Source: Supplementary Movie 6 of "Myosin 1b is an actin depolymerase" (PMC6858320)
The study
The authors use purified proteins, with no cells, in gliding assays filmed by TIRF microscopy. They ask whether myosin motors fixed to glass or bound to a lipid bilayer affect the assembly and disassembly of single actin filaments. The main motor studied is myosin 1b; muscle myosin II is used for comparison.

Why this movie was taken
It is the myosin II condition. Rabbit muscle myosin II is anchored on glass, with 2 mM ATP. Left panel ("Stab. Fil."): actin filaments stabilized with fluorescent phalloidin. Right panel ("Pol. Fil."): filaments polymerizing from 0.6 µM G-actin (monomers) in solution, 10% labelled with Alexa594. Actin is the bright signal in both, shown in greyscale. Each white rectangle frames the region used for a kymograph; each arrow marks the initial position of the filament analysed and stays fixed. Scale bar (left panel) 5 µm. The printed clock is in seconds, 0 to 120, over 13 frames, so about 10 s apart.

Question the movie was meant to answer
How do stabilized and polymerizing actin filaments behave over time, in position and in length, on a surface coated with myosin II?

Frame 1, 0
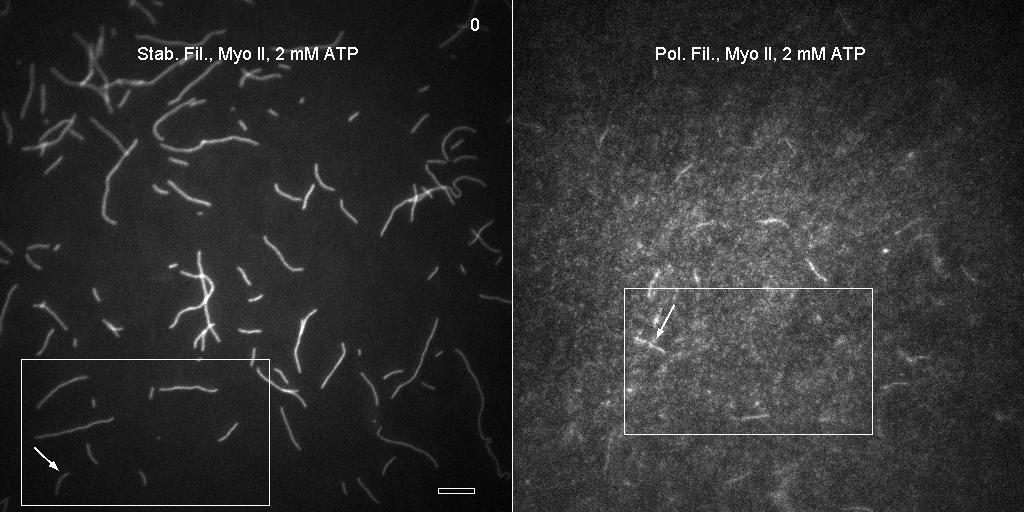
Muscle myosin II heads fixed to the glass bind actin, stroke as they turn over ATP, and let go. Each head steps toward a filament's barbed end, so because the motors cannot move, the filament should be pushed along with its pointed end leading. In other gliding assays with plentiful ATP, this motor drives actin at up to several micrometres per second, so a filament could travel many micrometres between these frames.

The two panels separate transport from assembly. Phalloidin locks subunits together, so the stabilized filaments should report sliding at nearly constant length. The unstabilized ones can exchange subunits while being pulled: at 0.6 µM G-actin, known rate constants predict barbed-end growth of very roughly 15 nm/s, with the pointed end near balance. The test is whether motor force changes that.

At clock 0, the stabilized population is dense and ranges from fragments of about 1 µm to curved filaments over 10 µm long, some crossing. The polymerizing filaments are fewer, mostly a few micrometres long, and faint, because only a tenth of the actin is labelled and fluorescent monomers probably contribute much of the surrounding haze. Their lengths fit early assembly, but a single frame cannot show growth, gliding or polarity.

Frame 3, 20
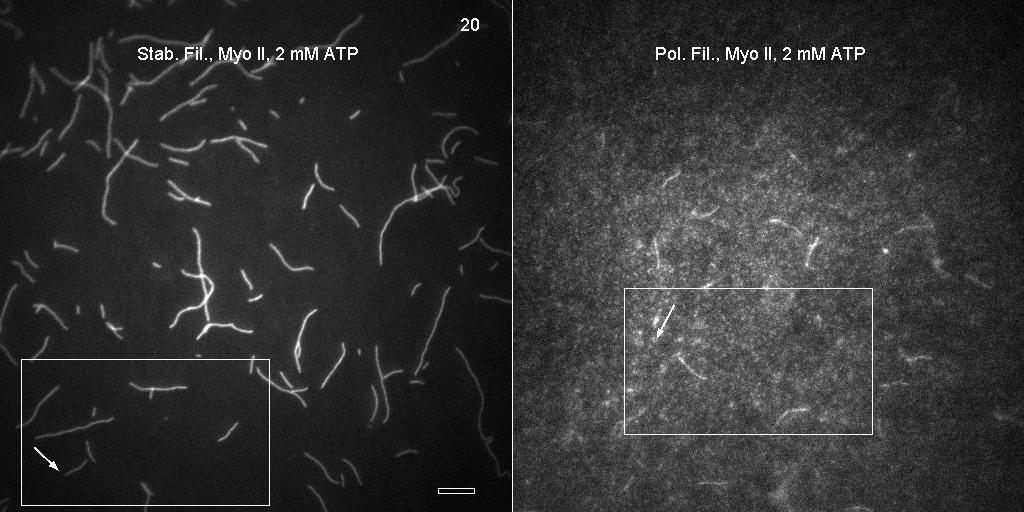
Myosin II is now sliding actin in both conditions. In the marked region the stabilized filaments behave unevenly: the roughly 8 µm one is carried about 4 µm along its own axis at unchanged length, mostly in the second 10 s, and the arrowed one leaves its mark, while a neighbour stays put. The stationary ones are probably held by inactive heads that bind without releasing.

The arrowed polymerizing filament travels about 6 µm, and another below it moves similarly. That is about 0.3 µm/s, slower than I suggested at clock 0; few active heads or drag could explain it. Both remain about 4–5 µm long, so this is transport rather than assembly. Predicted growth of 0.3 µm is too small to resolve here.

One long stabilized filament parts at a kink. Motors pulling against a pinned segment could snap it, but two overlapping filaments separating would look the same.

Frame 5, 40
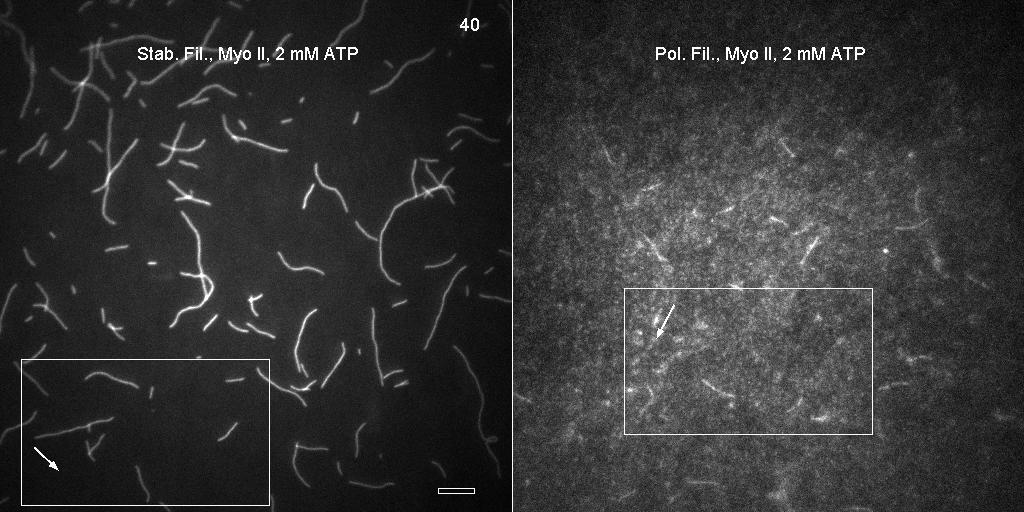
Myosin II keeps pushing filaments lengthwise, but its hold differs from filament to filament. In the marked stabilized region, the roughly 8 µm filament slides about 6 µm at a fairly steady 0.3 µm/s and unchanged length. It clears a short filament that stays in place, so the two had been overlapping rather than branched. The long neighbour is still immobile, supporting persistent tethering by non-cycling heads. Near the centre, another long filament glides more slowly across a stationary curved one.

The polymerizing filament below the arrow moves about 4–5 µm, fastest in the first 10 s, and remains about 5 µm long. The lower one appears as two shorter pieces. Breakage under uneven motor force is possible, as are a second filament or end loss, given the weak labelling.

One stabilized filament outside the region nearly doubles in visible length within 10 s. Since that is far too fast for subunit addition, a loose segment or another filament probably settled onto the motors.

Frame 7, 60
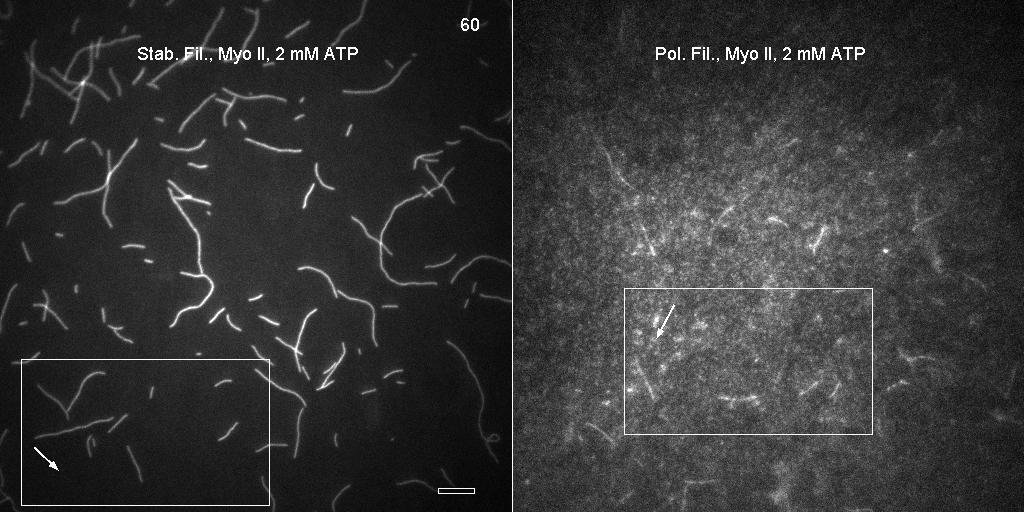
Myosin II carries separate stabilized filaments along the same track until their ends meet. The filament that had touched the end of a stationary curved one slides about 4 µm away by clock 60, while the curved one stays put at 4.4 µm, the length it had at clock 0. Nothing broke: a moving filament had rested briefly against a held one. The moving one, about 3.5 µm long, closes on a 3.9 µm filament ahead of it. By clock 60 the gap has gone and the two form one continuous line of about 7.5 µm, so they have either joined end to end or come closer than the light can separate.

Elsewhere, the large curved filament advances about 5 µm along its own contour, as expected when heads pull along the axis. Two filaments approach head-on and meet, so their polarities must differ: the motors have no common direction, and each filament's polarity sets its path.

The most traceable polymerizing filament in the marked region slides about 3 µm and measures 5.4 µm. Others look longer, but gaining several micrometres in 20 s far exceeds predicted growth, so landing or overlapping filaments are likelier.

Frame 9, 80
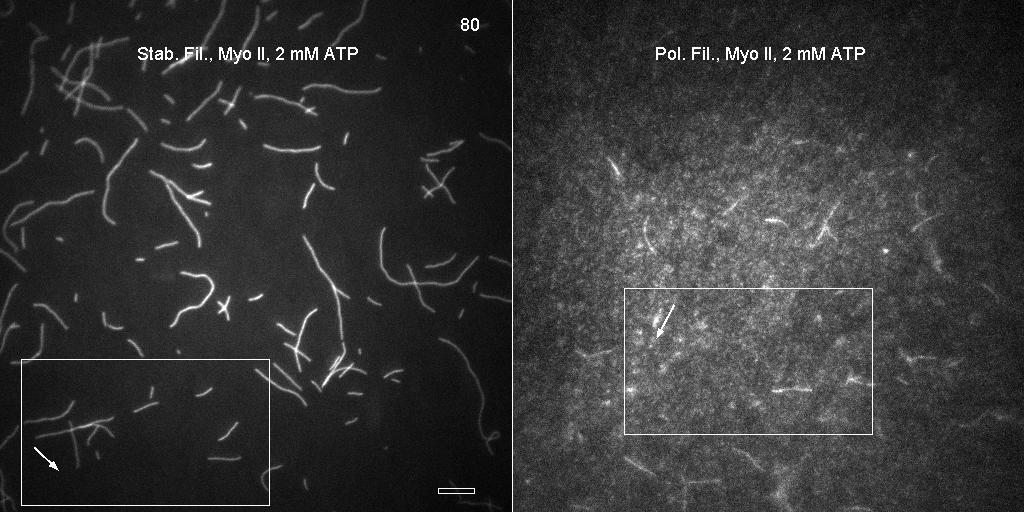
Myosin II heads pull on filaments independently enough for opposing filaments to pass. The two stabilized filaments that met head-on now overlap and keep sliding in opposite directions, so contact neither stalls nor turns them. The rear of one retraces its body's curve at about 0.4–0.5 µm/s, and the large curved filament advances roughly 7 µm along its own contour. Heads ahead probably guide each tip while the rest follows. The two filaments that came end to end at clock 60 cross the large curved one as a single unbroken line, still about 7.5 µm long, which makes a real joint more likely than chance contact.

Holding persists elsewhere: the long filament in the marked region is still immobile, while two others glide across it. Near the centre, the slow filament pulls clear of the stationary curved one, confirming that they were separate.

In the polymerizing panel, the clearest marked filament slides about 7–8 µm, faster in the second 10 s, and stays near 5 µm long. Its speed, nearly 0.4 µm/s, resembles that of mobile stabilized filaments, so unstabilized actin is transported comparably. Myosin II causes no obvious gain or loss, but the 0.3 µm growth predicted over 20 s remains below what these faint ends can show.

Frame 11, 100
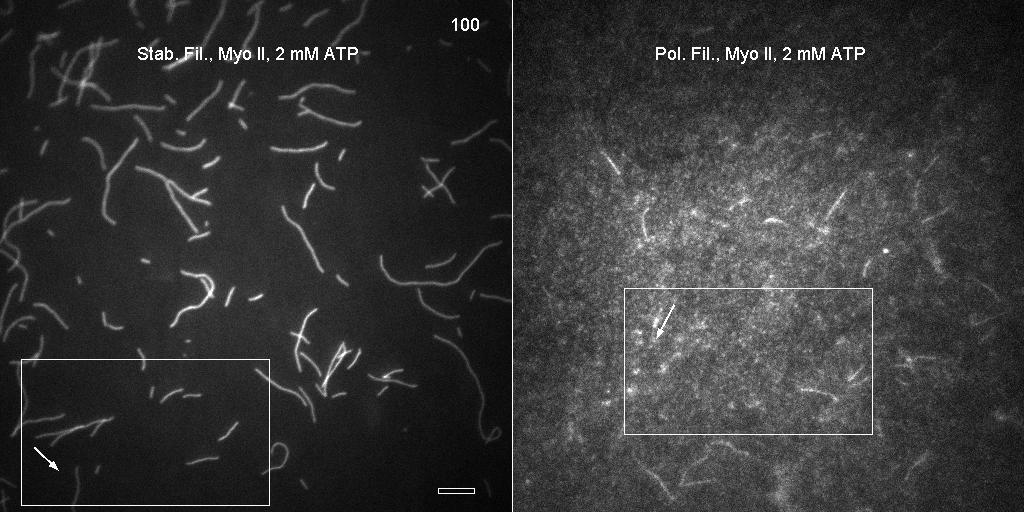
Myosin II keeps sliding filaments past one another, including along filaments that are held. Two long overlapping stabilized filaments part within 10 s and move in opposite directions. One advances about 5 µm and stays near 10 µm long. The other, about 7 µm long, is drawn roughly 7 µm into a cluster until its rear reaches the near end of a stationary filament that has lain there since clock 0. The two then form a narrow V. This looks like a hairpin, but the moving filament's length fits one arm and the held filament is the other, so no folding is needed.

Beside the marked region, another filament's tip turns round on itself until the body forms a loop under 3 µm across. Heads pulling a tip along a strongly curved track, while the rear follows, could impose a bend this tight; what first deflected the tip is not visible.

Speeds vary over time: the large curved filament advances only about 4 µm, roughly half its previous distance. The clearest polymerizing filament also slows, travelling about 4 µm, mostly in the second 10 s, and measures 5.5–6 µm. The similar speeds noted at clock 80 are therefore only approximate. Transport continues without resolvable growth or shortening.

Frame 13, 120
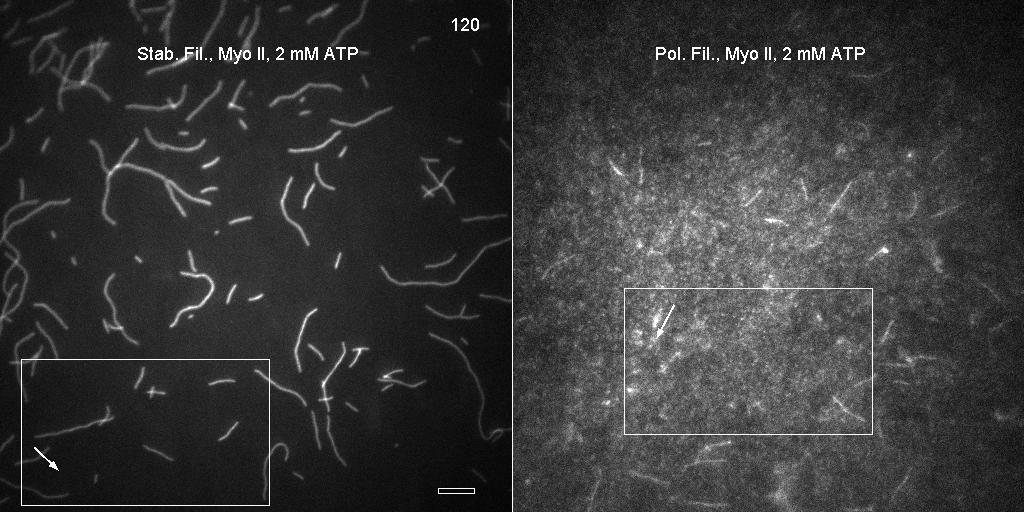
Myosin II carries filaments until the end while leaving their length broadly unchanged. In the marked stabilized region, two 4 µm filaments glide in opposite directions at a steady 0.3 µm/s, while the long neighbour stays held.

In the cluster, the 7 µm filament slides off the held one beside it and emerges beyond its far end at full length; the held filament does not move. A held filament therefore does not stop its neighbour. The tight loop closes on itself, then opens into a hook as the tip runs out along a straighter path, so the filament survived that bend without visibly breaking.

Near the stationary curved filament, another goes from absent to about 10 µm long in 20 s. Subunit addition cannot do this; motors probably captured a filament from solution and drew it progressively onto the glass.

The clearest polymerizing filament is the arrowed one, now about 30 µm along its path from its mark. It slides 4–5 µm in this interval and measures 5.3 µm, against 4.3 µm at clock 0. Predicted growth over 120 s is about 1.8 µm, so the movie argues against rapid motor-driven growth or shortening, but small rate changes need the kymographs.

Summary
Myosin II heads fixed to glass use ATP to push actin lengthwise, and because each filament's polarity sets its path, neighbours move in different directions. By clock 20, stabilized and polymerizing filaments were both gliding, and they continued to clock 120, mostly at about 0.1–0.5 µm/s with variation over time. Roughly a third of the stabilized actin present at clock 0, including the long filament in the marked region, stayed in place throughout, probably held by non-cycling heads.

Most traceable filaments kept their length, and no breakage is clearly seen. A filament that touched a held one at clock 40 slid away intact, met the filament ahead of it by clock 60, and the two then travelled to clock 120 as one unbroken line of about 7.5 µm. Two others met head-on at clock 60 and slid past each other by 80. At clock 100 one filament curled into a loop, which had partly opened by 120. The arrowed polymerizing filament can be followed throughout: it travelled about 30 µm, at 0.26 µm/s on average, and measured 4.3 µm at clock 0 and 5.0–5.9 µm from clock 20 on. Sudden gains elsewhere were far too fast for subunit addition, so they probably reflect landing or overlap.

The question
On myosin II, both kinds of filament change position, and neither shortens progressively. The answer is clear for transport: both arrowed filaments leave their marks and move along their axes. It is partial for length. Stabilized filaments keep theirs. The arrowed polymerizing filament gains about 1 µm, nearly all of it before clock 20, and a second one outside the marked region rises from about 4 to 5 µm; fitted rates are about 7 ± 3 and 16 ± 6 nm/s. In the paper's Supplementary Movie 5, at the same 0.6 µM actin and 2 mM ATP but with myosin 1b free in solution or inactivated, five polymerizing filaments lengthen at 9–16 nm/s. Growth on myosin II therefore probably continues at a similar or modestly lower rate, and rapid motor-driven shortening or growth is unlikely. Two faint filaments cannot decide a modest effect, which needs the kymographs.

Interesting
1. Gliding is slow for muscle myosin II, which often drives actin at several µm/s elsewhere. The speed itself is probably normal for this assay: the same laboratory reports that its myosin II moves actin five times faster than myosin 1b, whose speed is about 50 nm/s, in a closely related assay containing 0.3% methylcellulose [PMC7522023]. That predicts about 0.25 µm/s. I am fairly sure of the speed, not of its cause: viscous medium, few active heads or rigor-like heads could all contribute, and the large held fraction favours the last. Vary methylcellulose and motor density, and remove inactive heads.

2. Two gliding filaments may have joined end to end. The gap between them closes by clock 60, the combined length equals the sum of the two, and they stay continuous for 60 s. I am moderately sure that they are joined, since ends closer than the resolution would look the same. Label filaments in two colours and follow the joint. The lack of clear breakage is also notable, because on other muscle myosin surfaces filaments fragment after ATP is added [PMC4995457]; breakage before filming started cannot be excluded.

3. A filament's body follows its tip's curved path. The large curved filament does this from clock 40 to 120, suggesting that heads along its length keep it from swinging sideways. I am fairly sure of the path-following, less of the mechanism. Lower the motor density and test whether tips and bodies wander more.

